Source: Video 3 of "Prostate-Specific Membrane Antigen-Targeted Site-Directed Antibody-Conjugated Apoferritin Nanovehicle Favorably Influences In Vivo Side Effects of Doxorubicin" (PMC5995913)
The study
The authors load the anticancer drug doxorubicin (DOX) into horse spleen apoferritin (APODOX), attach mouse antibodies against prostate-specific membrane antigen (PSMA) to its surface (APODOX-anti-PSMA), and test these forms against free DOX in cultured prostate cancer cells and tumour-bearing mice.

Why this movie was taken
It is one of a set of time lapses comparing DOX forms on living human LNCaP prostate cancer cells. Here the cells receive APODOX-anti-PSMA with no competing antibody. Imaging is by holographic quantitative phase microscopy: grey level reports cell dry mass per area (pg/µm²), brighter meaning more mass. DOX is itself fluorescent; the red overlay is presumably its signal, though the colour is not explained. Single panel. The printed clock, read as hours:minutes, runs from 00:00 to 23:12 over 349 frames, about 4 min apart. Scale bar 50 µm.

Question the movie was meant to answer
Does DOX signal appear in cells given the targeted carrier, when and where, and does the cells' appearance change over the recording?

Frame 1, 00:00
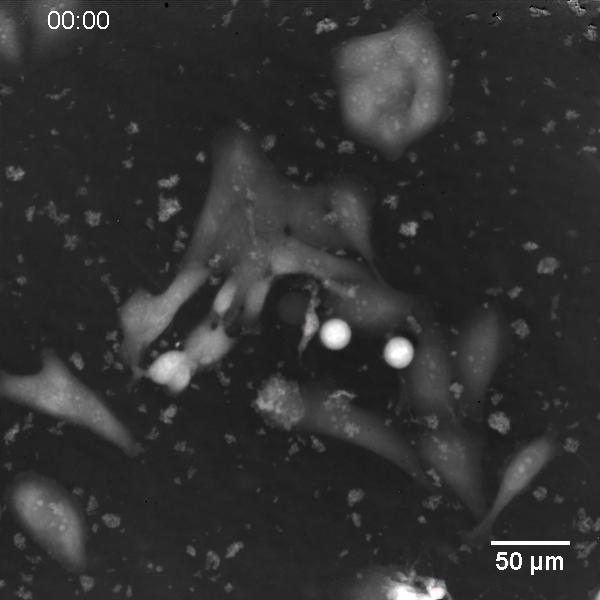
These are LNCaP prostate cancer cells, which carry PSMA on their plasma membrane. In other work, PSMA in LNCaP cells is internalised through clathrin-coated pits into endosomes, and antibody cross-linking induces its uptake (PMC3686812). The carrier should therefore bind PSMA, enter endosomes and reach acidic compartments, where the apoferritin shell loosens and frees DOX. The drug can then enter the nucleus, intercalate into DNA and poison topoisomerase II, usually killing cells over many hours. The experiment probes whether and when DOX signal builds up in cells, and whether their mass distribution then changes. Uptake through ferritin receptors is also possible, such as SCARA5, which takes up horse spleen ferritin in HeLa cells (PMC6021343), so this movie alone cannot prove that PSMA is the route.

At the start most cells look viable: they are adherent and spread, with their dry mass thinned into broad bodies and tapered processes, and many touch neighbours in a loose central group. Two cells are compact spheres about 20 µm across, so their mass is concentrated; they could be mitotic, poorly attached or dying. A third, at the lower left of the central group, is partly rounded. Granular clumps lie between and over cells. They are nearly absent from the companion recording with free DOX, so they are probably aggregated carrier protein, though they carry no obvious DOX signal. The spread cells show none either. Only the dense debris at the lower edge, and barely a shrunken sliver beside one sphere, are tinted, perhaps as dead-cell remains binding drug or autofluorescing.

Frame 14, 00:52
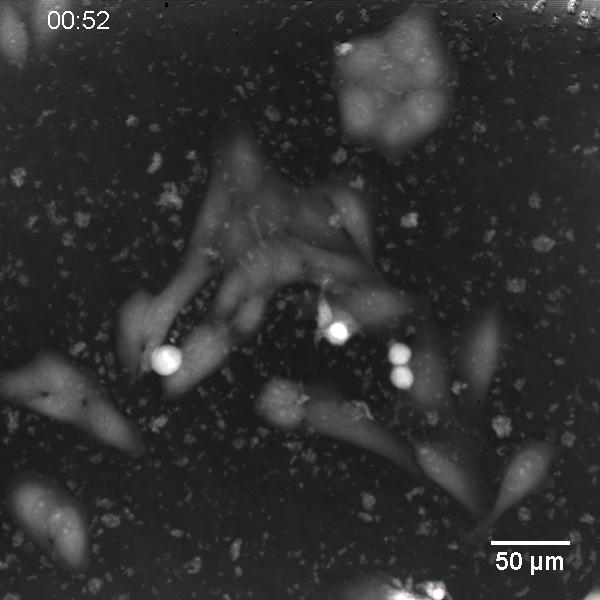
The cells are still dividing, so any drug delivered so far has not stopped those already committed to mitosis. Both compact spheres were mitotic, not dying as I had allowed: the one beside the shrunken sliver splits in two by about 00:16, and the other elongates at 00:36 and is two rounded daughters by 00:44. By 00:52 the first pair seems to include one flattening daughter beneath or beside a still-dense sister, as expected when adhesion returns after cytokinesis. At the lower left of the central group, a third cell has rounded up. A straight dense bar across it is probably a metaphase plate, and it has not yet divided. Neighbouring cells there spread thinner.

Spread cells and daughters show no clear DOX signal. The faint signal stays in the sliver and in dense material at the lower edge, which fits drug binding to dead remains, though autofluorescence is possible. In other work, DOX damage acts mainly through S/G2 checkpoints, over hours, so an unaffected mitosis this early is unsurprising.

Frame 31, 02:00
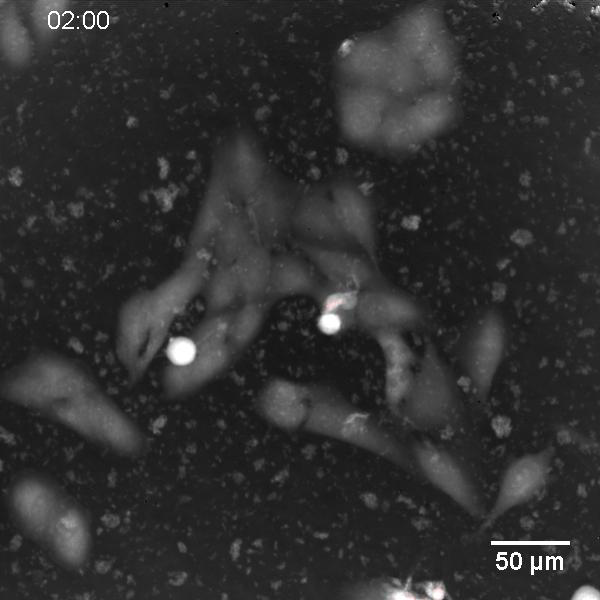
One division is now finished: the right-hand daughters lengthen from about 01:16, flatten by 01:36 and lie by 02:00 as a thin strip against a spread neighbour. Their mass spreads over a larger area as mitotic rounding relaxes and adhesions re-form, so carrier exposure has not blocked mitotic exit in this pair.

The cell at the lower left of the central group is still round and undivided after more than an hour. Its plate is no longer clear, perhaps because the cell turned. This could be a slow metaphase, and it is too early to call it drug arrest.

The sphere beside the tinted sliver also fails to spread. The thin skirt around it shrinks instead of extending, which weakens my reading of a flattening daughter; that pair may be adhering poorly or dying. The sliver shortens and thickens, and its signal becomes slightly more distinct, which fits DOX binding in a damaged cell, though compaction alone could concentrate it. Spread cells still show no clear DOX signal.

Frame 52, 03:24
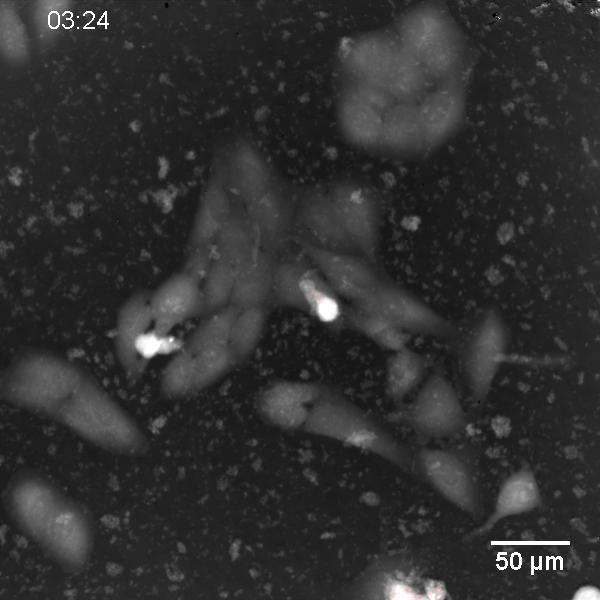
The round cell at the lower left of the central group ends its long rounding abruptly. It is still a smooth sphere at 02:16, but its surface breaks into dense lobes from 02:20, and by 02:56 these gather into two unequal masses that remain compact at 03:24. Blebbing can accompany normal cytokinesis, when cortical tension is uneven, but unequal pieces that do not flatten fit a failed division or apoptosis from mitosis better. It shows no clear DOX signal, so I would not attribute this to the drug.

The pair that divided on the right behaves normally by contrast: its daughters separate by 02:56, and by 03:24 the upper one is flattening along the group's right arm while the lower stays rounder.

The sphere beside the tinted sliver has not spread, and the two now form one dense, club-shaped body with DOX signal near their junction. This favours the dying-pair reading, with drug probably binding exposed nucleic acid. Signal also looks stronger in the dense material at the lower edge.

The lower-right spindle cell draws its mass into a rounder body behind a thin tail, probably ordinary contractile migration. Spread cells still lack visible DOX, though dilute drug could lie below detection.

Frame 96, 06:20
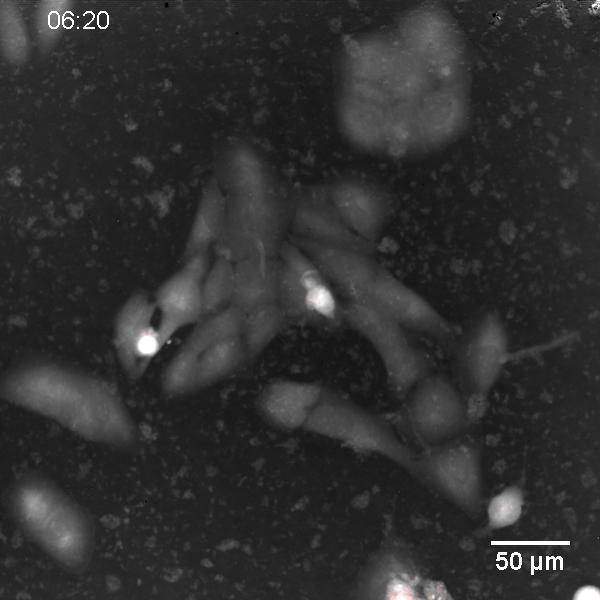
The surviving cells still move and adhere normally, while the damaged ones are running through death. At the lower right of the group, the upper daughter of the right-hand division spreads along the arm, advances back toward its small sister and rejoins it by about 06:00; the sister flattens as they touch, so by 06:20 they form one continuous band. The long spindle cell keeps its contact with the cell below it, so actin and adhesion machinery works and any drug inside has not yet disabled it.

The failed mitotic cell draws its two masses into one small, very dense sphere by about 04:24 and stays so, with a few fragments beside it. This favours apoptosis over failed division. The club-shaped body turns lumpy from about 04:52 and then dims, probably losing mass through leaky membranes; its DOX signal dips to nothing near 05:12 and returns faintly by 06:00.

The lower-right cell shortens its tail and becomes a dense, lemon-shaped body, which weakens my migration reading: it may be entering mitosis or detaching. Spread cells show no clear DOX; signal persists at the lower edge. Substrate clumps become sparser by about a quarter after 04:48, but loss of focus or dispersal could explain that as well as uptake.

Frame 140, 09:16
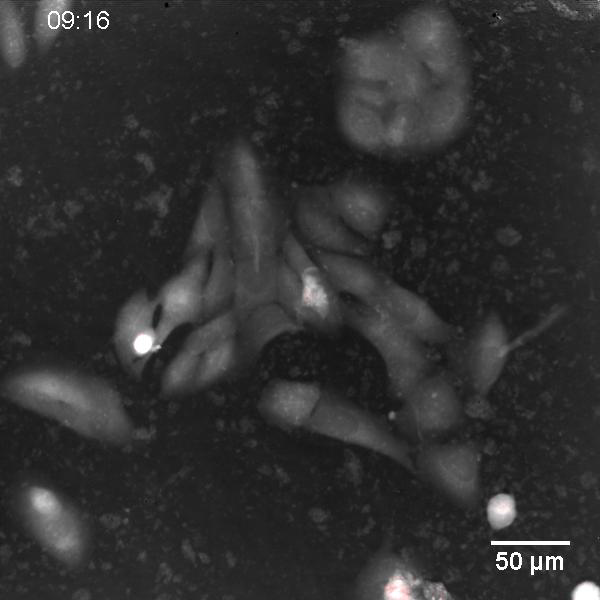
The dying club-shaped body is now in late breakdown: its dense core turns granular and loses dry mass, as expected once the membrane leaks and contents escape. DOX signal strengthens there by 06:48 and lies as speckles through the remains to 09:16, without a steady rise. Drug or carrier is probably binding exposed nucleic acid and protein, which needs no PSMA-driven uptake.

The lower-right cell loses its tail and becomes a smooth, dense sphere by about 08:16. It shows no clear plate or division, so detachment or early death now looks at least as likely as mitosis. The failed mitotic cell stays condensed.

Living cells begin to pull apart: clefts deepen in the upper-right colony, gaps open in the central group, and its lower margin retracts into a concave arc. Actomyosin tension is probably outpacing adhesion, whether through ordinary remodelling or early stress. Spread cells still show no sustained DOX signal, so this cannot yet be tied to drug.

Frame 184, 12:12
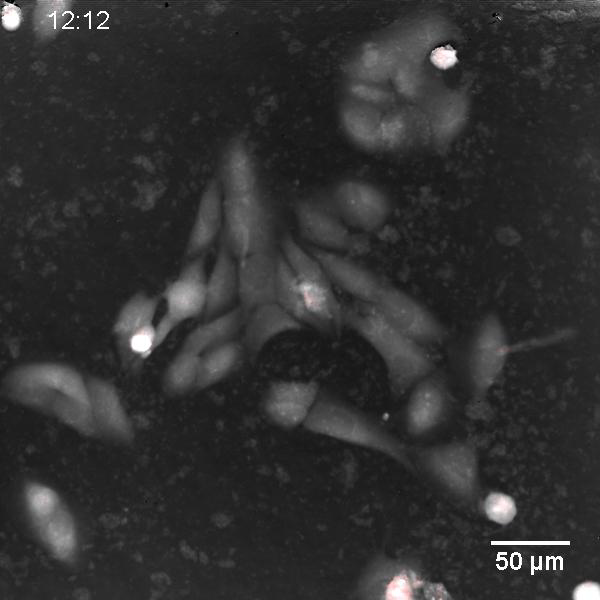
The living cells keep losing spread area, and DOX signal remains mostly in dying ones. In the central group, cell bodies narrow and thicken while the clefts between them widen. The cell near the group's lower-right end pulls away from its neighbours into a dense oval by about 11:44. Continued retraction in several cells favours stress over routine remodelling, probably adhesion loss under contractile tension, though there is no untreated control here.

In the upper-right colony, one spread cell tears free of its neighbours and collapses between 09:36 and 09:44, leaving a notch and a dense, rough body that gains DOX signal over the next hours. A cell that stays spread for nine hours and is gone in eight minutes fits an executioner switch better than gradual decline. The upper-left edge cell also contracts, between 11:52 and 12:04, and shows DOX signal as it does so, which favours death over mitosis.

The lower-right sphere has stayed round for about four hours without dividing and now carries faint signal, favouring death over mitosis. The failed mitotic cell also gains a faint rim of signal, while the club-shaped remains flatten further. Spread cells show no clear DOX, apart from a speck at one cell's tail base and a small, recurring patch on a cell at the top edge from about 10:00.

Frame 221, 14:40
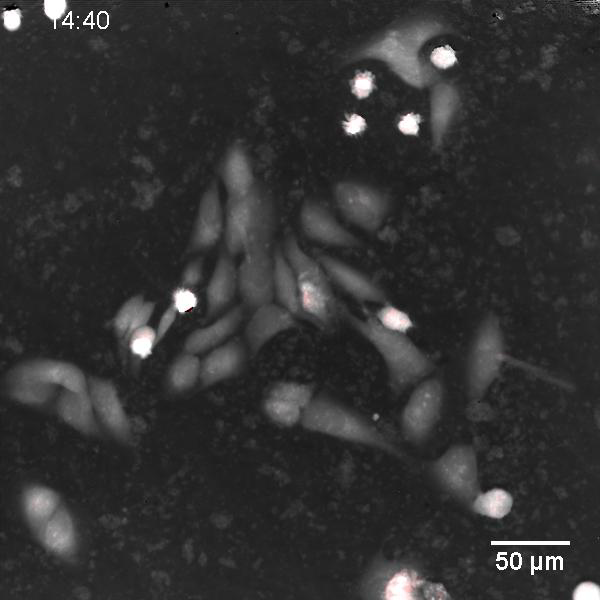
Death now spreads from isolated cells to healthy-looking neighbours, each collapsing fast. The upper-right colony loses three cells one after another, by 12:24, 12:52 and 13:12. Each shrinks within about 4 to 12 minutes into a dense, spiky body, fitting apoptotic contraction, in which caspase cleavage of ROCK1 drives forceful contraction and blebbing (PMC8087448). The spikes are probably retraction fibres or blebs. The colony's survivors stretch or narrow around the gaps.

A cell beside the failed mitotic remnant collapses by 12:36, the top-edge cell with the small DOX patch between 13:16 and 13:40, and one on the group's right arm between 13:56 and 14:04. The edge cell that contracted by 12:04 has not divided, supporting death.

DOX signal appears on most collapsed bodies, often within minutes of contraction. Compaction could reveal drug already inside, as the patch seen earlier on the top-edge cell suggests, or dying cells could bind it late; where mass saturates the display, the overlay cannot show either. The failed mitotic remnant swells a tinted blister, probably secondary necrosis. Other spread cells keep narrowing without clear DOX, apart from the recurring tail-base speck.

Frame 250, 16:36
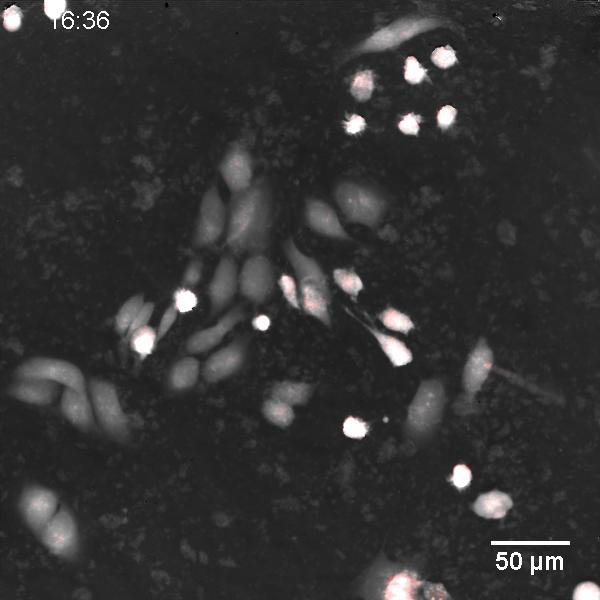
Death accelerates through the population: eight more cells collapse in under two hours, mostly on the group's right side and in the upper-right colony, which is left with one narrowing strip of a cell. Each goes late and fast. The spindle cell below the group is still extended at 15:00 but is a dense sphere by 15:20, tethered by a thin fibre; its triangular neighbour follows by 15:56. The large right-arm cell contracts into a club by 16:16, its tail still attached. Similar timing in separated cells suggests a shared exposure reaching a threshold, probably activating caspases, although failing culture conditions could also synchronise death.

DOX signal marks most collapsed bodies. Faint signal now also appears in a few uncollapsed cells, including one of the pair below the group. This modestly favours drug entry before death over purely post-mortem binding, but nuclear location is unresolved and their thickening could reveal dilute drug. The cells at the left remain spread, so sensitivity or dose varies.

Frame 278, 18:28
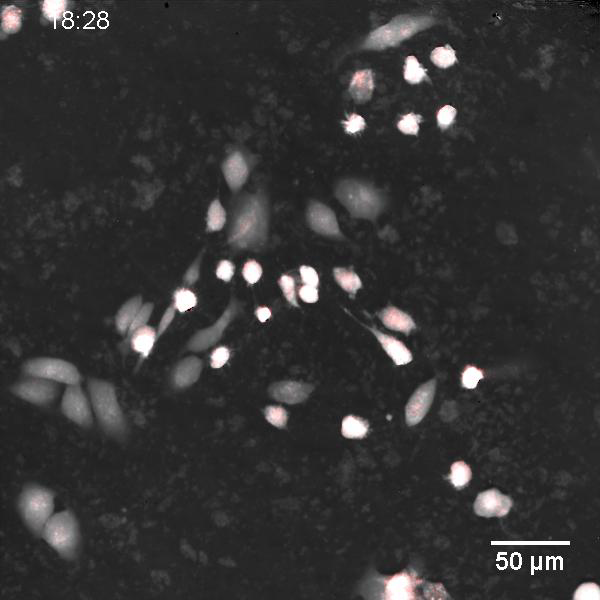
The wave of collapse now moves inward through the central group, and some cells seen to carry DOX signal beforehand are among those that die. The right-hand cell with the speck at its tail base contracts from 16:36 and is a sphere by 16:56, and the tinted member of the pair below the group condenses more slowly. This order favours DOX entering before death, though collapse concentrates the signal too, and the faint streak in one still-spread central cell shows that visible signal need not mean imminent collapse.

At the group's right side, the long cell lying with the old club-shaped remains stays extended until 17:32, then contracts within about 20 minutes into a dense two-lobed body. The tint there belonged to the overlying remains, so it says nothing about drug inside that cell.

Two central neighbours collapse by about 17:00 and 18:08, and one at the lower margin by 17:48. The first pulls the small body of a recently collapsed neighbour about 12 µm toward it between 16:52 and 17:08, along a thin fibre; the body recoils more than half that way by 17:48. Contractile force therefore still passes through surviving attachments, which are elastic. Other cells narrow, perhaps approaching collapse, while the left-edge cluster stays uncollapsed, its four cells now clearly separated.

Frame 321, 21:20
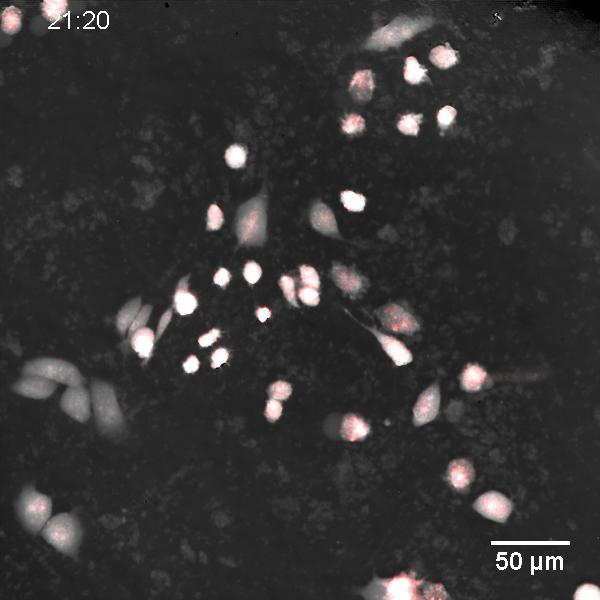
The wave of death now moves into its second phase: cells still collapse, while several that collapsed earlier lose membrane integrity, probably by secondary necrosis since no phagocytes clear them. On the group's right arm, one dense body frays by 18:56 and its neighbour by about 20:24. Both broaden into dim, granular remains as dry mass escapes. A collapsed cell below the group swells a pale blister, and some upper-colony and lower-right bodies dim too. DOX signal becomes more conspicuous in these remains, through late binding or because falling mass unmasks the overlay.

Two lower-left cells of the central group contract by 18:56, and the large upper-right one between 20:24 and 20:52 after showing faint central specks. The topmost cell and the upper member of the pair below the group condense more gradually.

The central cell keeps its DOX streak for nearly three hours while narrowing, so it evidently tolerates that signal. The left-edge cluster remains spread, and the lower-left pair shows central signal, perhaps nuclear.

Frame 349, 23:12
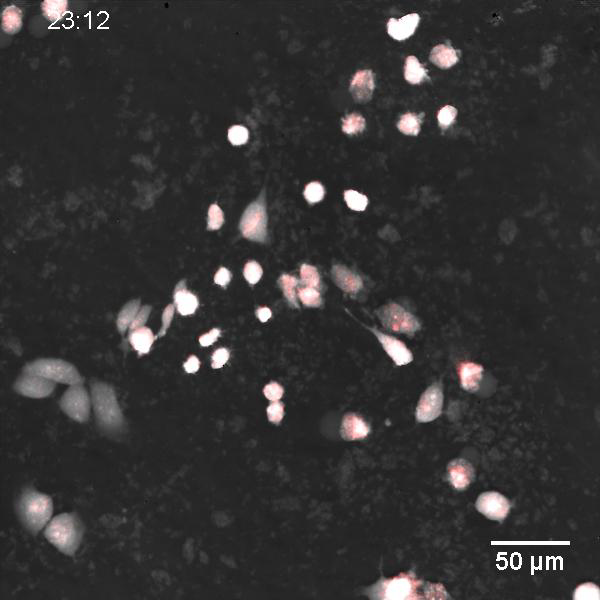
The recording ends with collapse and secondary necrosis still running side by side. The last strip-like cell of the upper-right colony stays extended to 22:12, with faint speckled DOX signal, then contracts within about eight minutes into a dense, lobed body, so none of that colony remains spread. The tailed cell in the upper central group dies more slowly: it withdraws its tail by 21:56, becomes a sphere by 22:36 and keeps condensing, with no strong DOX signal beforehand. The dense trio beside the right arm loses mass from about 21:30 and frays into dimmer, granular remains where DOX signal shows more clearly, while two lower-right bodies carry pale blisters, probably fluid swelling under failing membranes; that of the tailed right-hand cell is new.

The streaked central cell still holds on, though narrower, and the left-edge cluster and lower-left pair barely change, which points to uneven dose or sensitivity. Overall, DOX signal appears late, mainly in dying cells and faintly in some living ones. That fits drug-induced death, but without controls it proves neither PSMA-dependent entry nor causation.

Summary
LNCaP cells carry PSMA. In other work, bound antibody is internalised with PSMA (PMC3686812), so the carrier should reach acidic endosomes, release DOX and let it reach DNA. These steps are not resolved here.

Most cells start spread and adherent. Two mitotic cells divide by 00:44, and one pair completes spreading by 02:00. A third mitotic cell breaks up from 02:20 and condenses by about 04:24, probably by apoptosis. From about 09:00 to 12:00 living cells retract and separate, suggesting weakening adhesion under contractile tension. After a first colony cell collapses between 09:36 and 09:44, deaths multiply from about 12:00 and accelerate between 14:40 and 16:36. Individual cells often shrink into dense, spiky bodies within about 4 to 12 minutes, as in apoptotic contraction, although a few condense over an hour or more. From about 18:30 more bodies lose dry mass, fray or blister, probably by secondary necrosis. By 23:12 most cells are collapsed, but the left-edge cluster and lower-left pair remain uncollapsed, though narrower, and one DOX-streaked central cell persists.

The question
The movie answers partly. DOX signal does appear: in debris from the start and in a dying pair by 03:24, on a collapsed colony cell by 12:12, and on most collapsed bodies by 16:36. A small patch on a top-edge cell from about 10:00, and faint signal in a few uncollapsed cells by 16:36, precede several collapses. This favours entry before death, but collapse and permeabilisation also strengthen the signal. Nuclear delivery is unresolved. Appearance changes clearly: spread cells at 03:24 are retracting at 12:12, many are dense bodies at 16:36, and some are granular, blistered remains at 23:12. In the companion recordings, one field each, free DOX collapses most cells by about 06:00; with competing anti-PSMA antibody most cells are still spread at 18:00, yet many have collapsed by 23:00. Competition may thus delay death, but plating density differs, no untreated cells are shown, and the overlay scale shifts within the competition recording, so signal levels cannot be compared. This recording alone cannot show that PSMA mediates uptake or that DOX causes the death.

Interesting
First, the overlay cannot show drug where dry mass saturates the display, so freshly condensed bodies look untinted whatever they hold, and older bodies seem to gain drug as they lose mass. At matched grey level, earlier-collapsed bodies carry only modestly more signal at the end (rank correlation -0.40, 30 bodies), and some of the oldest are among the weaker. Late entry through leaky membranes is therefore possible but not shown. Confident about the display limit; test the rest with raw fluorescence intensities and a membrane-impermeant DNA dye.

Second, the upper-right colony dies completely, with several losses in sequence (12:24, 12:52, 13:12), while the left-edge cluster survives. Clonal differences in PSMA, drug efflux or apoptotic threshold, or signals between neighbours, could explain this. The difference is clear, its cause a guess; test by PSMA staining, a caspase reporter and spatial statistics against shuffled death times.

Third, the streaked central cell keeps visible signal for about seven hours without collapsing. Its signal emerges along a thin ridge of dry mass that crosses this part of the group from the start, so it may mark carrier or debris on the surface or in a fold; DOX trapped in endosomes or lysosomes, away from DNA, is the alternative. Low confidence; test with confocal imaging, lysosome and nuclear markers, and separately labelled apoferritin.

